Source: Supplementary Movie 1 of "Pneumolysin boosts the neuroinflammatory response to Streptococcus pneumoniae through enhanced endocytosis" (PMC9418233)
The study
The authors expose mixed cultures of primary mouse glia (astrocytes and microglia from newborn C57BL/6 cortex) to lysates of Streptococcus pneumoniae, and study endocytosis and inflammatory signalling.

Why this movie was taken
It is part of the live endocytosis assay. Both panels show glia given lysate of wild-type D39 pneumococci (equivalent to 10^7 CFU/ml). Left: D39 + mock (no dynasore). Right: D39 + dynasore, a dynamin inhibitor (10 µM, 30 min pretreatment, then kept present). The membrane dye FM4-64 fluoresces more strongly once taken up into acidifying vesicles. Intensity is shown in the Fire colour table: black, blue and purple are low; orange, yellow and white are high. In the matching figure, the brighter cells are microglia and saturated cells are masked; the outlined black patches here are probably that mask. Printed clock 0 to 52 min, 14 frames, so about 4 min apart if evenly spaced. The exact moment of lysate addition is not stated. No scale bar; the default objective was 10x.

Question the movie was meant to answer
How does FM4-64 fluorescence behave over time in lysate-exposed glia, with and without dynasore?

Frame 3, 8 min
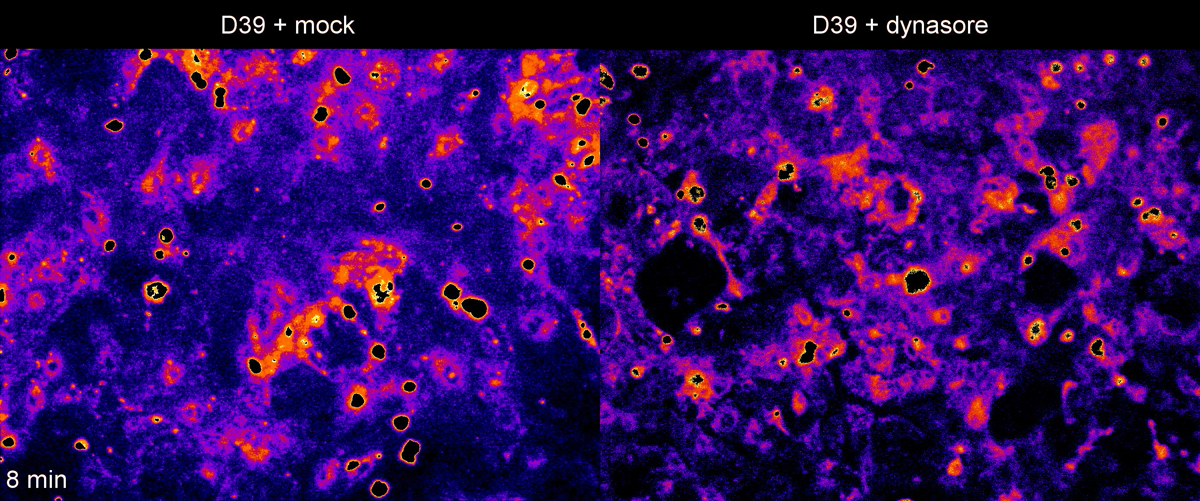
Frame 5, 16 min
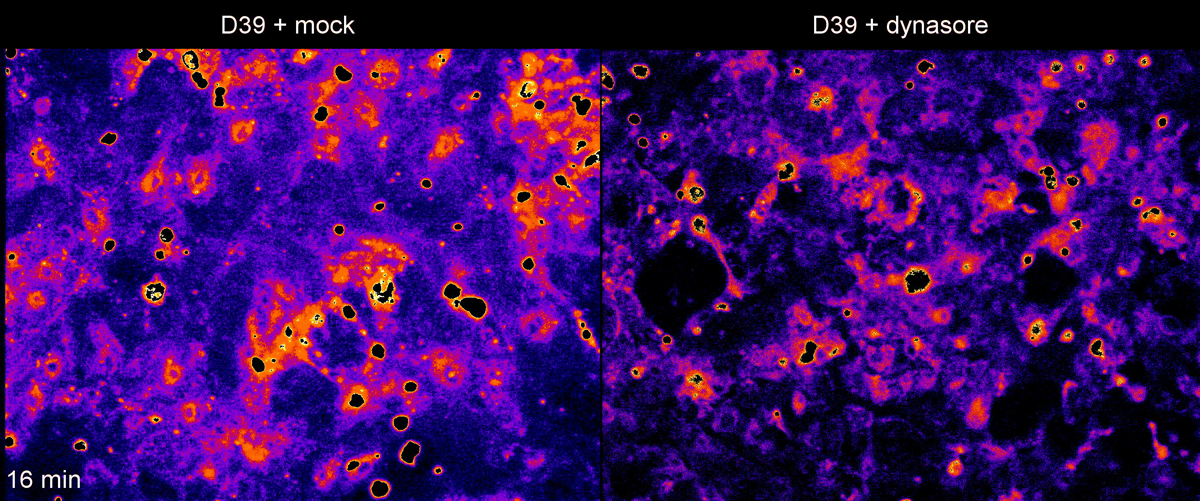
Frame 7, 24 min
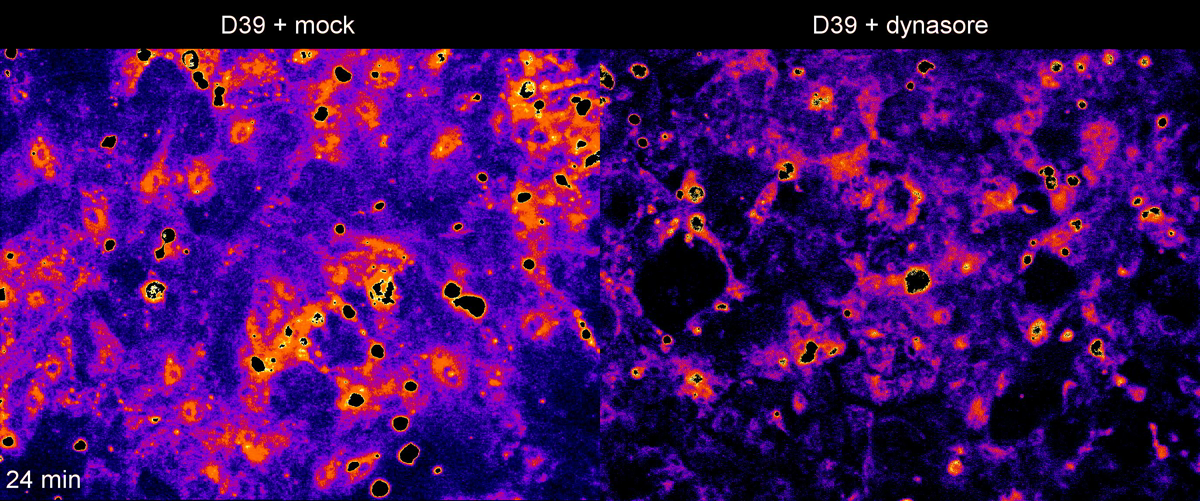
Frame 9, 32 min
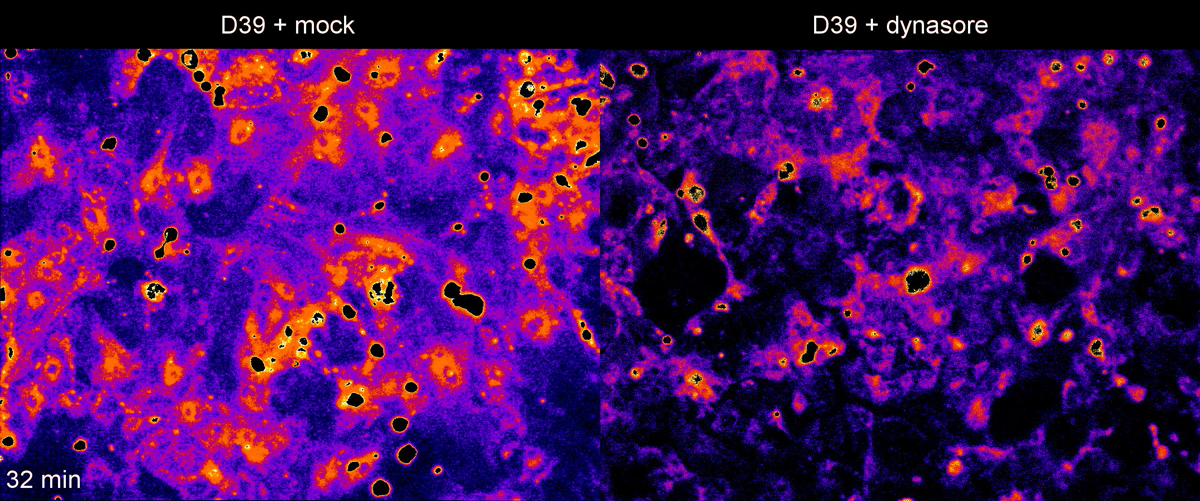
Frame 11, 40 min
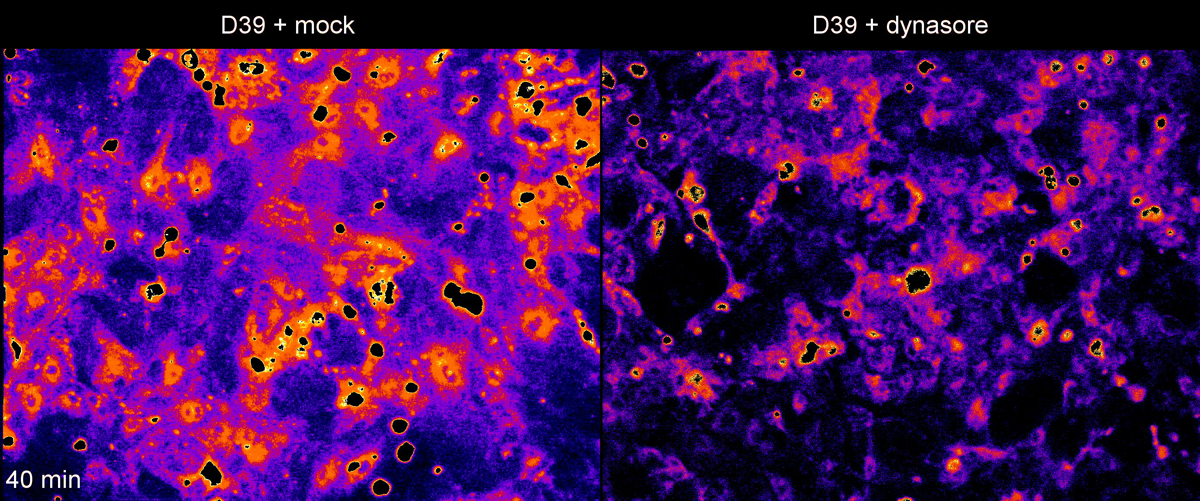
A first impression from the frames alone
Abrupt retraction of a thin sheet, with two neighbouring cells reshaping and brightening together. Seen: between 24 and 28 min the thin cytoplasm over the gap margin pulls away. The process-bearing body saturates and elongates along its process, the neighbour narrows, and both hold these shapes to 52 min. Inference: the two cells shared a tensed sheet or adhesion that failed, and recoil packed already-internalised dye into less area, so a local FM4-64 gain need not mean uptake. Known from other work: pneumolysin can make astrocytes retract. Active contraction, local membrane breach or dynamin-independent uptake are alternatives.

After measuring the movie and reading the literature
Glial bridge pulls, snaps; neighbours recoil, bunching dye
In one place in a glial culture given pneumococcal lysate plus dynasore, a cell was slowly pulled toward a thin bridge of cell material until the bridge vanished within 4 minutes, after which the two cells sprang apart and one brightened while the total displayed dye stayed about the same, so its brightening looks mostly like bunched-up dye rather than new uptake.

Untested first: no dynasore-only, lysate-free or pneumolysin-deficient movie exists, no z-stack, and bright pixels are masked. Cause therefore cannot be settled. What follows is one event, two cells, one field.

What is seen. In the dynasore culture a thin dye-bearing bridge crosses the upper margin of a cell-free hole, between a bright process-bearing cell (probably microglia; inferred from brightness) and a dimmer neighbour. Between 24 and 28 min it disappears, and both cells keep new shapes to 52 min. Bridge intensity drops from 66.7 to 15.3 in one step. Before that, the process-bearing cell is drawn toward the bridge: its far flank moves 105.9 to 102.4 px over 24 min, then jumps back to 106.2 and 107.3, while a nearby control flank varies by about 1 px. Of 13 trackable cores, only this one shows a 3-px pull and reversal. The neighbour moves the other way. A loaded link that failed explains pull, reversal and timing together; force itself was not measured, and contraction of the bridge may have created the load.

Is it uptake? Summed displayed dye in a box around both cells is 0.991 across the step; the middle loses about 27,000 units, the left cell gains 21,000 and the right 3,600. The test can see uptake: mock-panel boxes rise 1.28-fold over the same period. Three things count against a pure-redistribution claim. The sum had already risen about 10% from frame 5 to 7, partly with an arriving bright body. The event box at 1.04 sits at the 78th percentile of its panel over longer windows. If masked pixels are 1.5-2 times the ceiling, frame 10 would be 1.06-1.11. Redistribution is the main source, not proven the only one. The process-bearing cell was already saturated at time 0, so the clear brightening is the neighbour's.

Context. PLY makes astrocytes retract within 30 min through actin (PMC3210454), D39 lysate shrinks microglia (PMC6525981), and the source paper shows PLY-induced shrinkage, gradual in Movie 2. PLY still permeabilises glia under dynasore, so continued retraction is unsurprising; dynasore can itself alter actin. A lower-left rim cell also changes around 32 min, but gradually, so it is not counted. Absence in the mock panel is weak evidence.

Verdict. Real, unreported in what I read, and a single new case of a known behaviour. Its use is a caution: local FM4-64 brightness can rise by shape change.

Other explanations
1) Active contraction of both cells without a loaded bridge, about 30%. For: PLY retraction of astrocytes is actin-dependent. Against: the cell first moved toward the bridge and reversed exactly at its loss. Contraction of the bridge itself before failure fits both readings; 4-min sampling cannot separate them.
2) Local uptake burst as main cause, about 10%. For: neighbour gains saturated pixels; sum rises to 1.06-1.11 by frame 10 if masked pixels are 1.5-2x the ceiling. Against: 0.991 at the step, losses balance gains.
3) Focus change or local lift-off, about 5%. For: the focus proxy is lowest at frame 8, no z-stack. Against: unmoved cell constant, change permanent, lateral pull beforehand.
4) Mask or display artefact, about 2%. Mask failure made false steps elsewhere, but the bridge is unsaturated and unsaturated flank positions show the recoil.
5) Small bright body arriving at frame 6 as trigger, about 15% as contributor: one coincidence. The pull began earlier, by frames 1-5.
6) Dynasore off-target effect on actin and cell shape (review), about 25% as contributor; not testable here.
7) Lysis, about 5%. Against: dye and shapes held to 52 min.

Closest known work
Nearest: PMC3210454 (opened, passages). Purified PLY on primary astrocytes gives cell and process retraction and displacement within 30 min, blocked by cytochalasin D. Same: glia, toxin, time scale. Left as new: one bridge failure with measured pull and recoil, under dynasore, with dye accounting.
PMC6525981 (opened, passages): D39 lysate shrinks pure microglia. Differs: no dynasore, no bridge loss in those passages.
PMC9418233 (source): PLY shrinks microglia with vesicle clustering.
PMC4396812 (opened, passages): dynasore has dynamin-independent effects on actin and cell shape.
PMC4396600 (opened, but the search words matched only its reference list; abstract opening): dynasore and pyolysin, titled protective; whether shape was studied was not established.
Searches for PLY with dynasore, dye brightening by shape change, and recoil after adhesion loss gave no direct match among titles and abstracts. Recoil after cutting a tensed tissue is an established assay (PMC10366990, abstract only).

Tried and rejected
Centroid of the whole process-bearing cell (first version: 94.9 to 99.9): replaced, since the frame-7 value included bridge and debris; core and right-flank tracks used instead. Neighbour area above 90 px as growth: catches only bright spots before frame 8. Connected gap area: unstable, merges with other dark areas. First step detector: mock-panel hits were failed mask fill and clock text. Second detector excluding saturation: the mock panel still gave 5 hits at threshold 18, four at panel edges not inspected and one a slowly enlarging dark patch; only 0.81 of the mock panel was eligible against 0.92, so absence in mock is weak. At that threshold the dynasore panel gave 3: this event, the lower-left rim, and a small shifting body. The lower-left rim cell as a second abrupt event: visible in images, but rim mean rises gradually 42.3, 44.9, 45.7, 49.6, 50.3 in frames 5-9, so not counted.

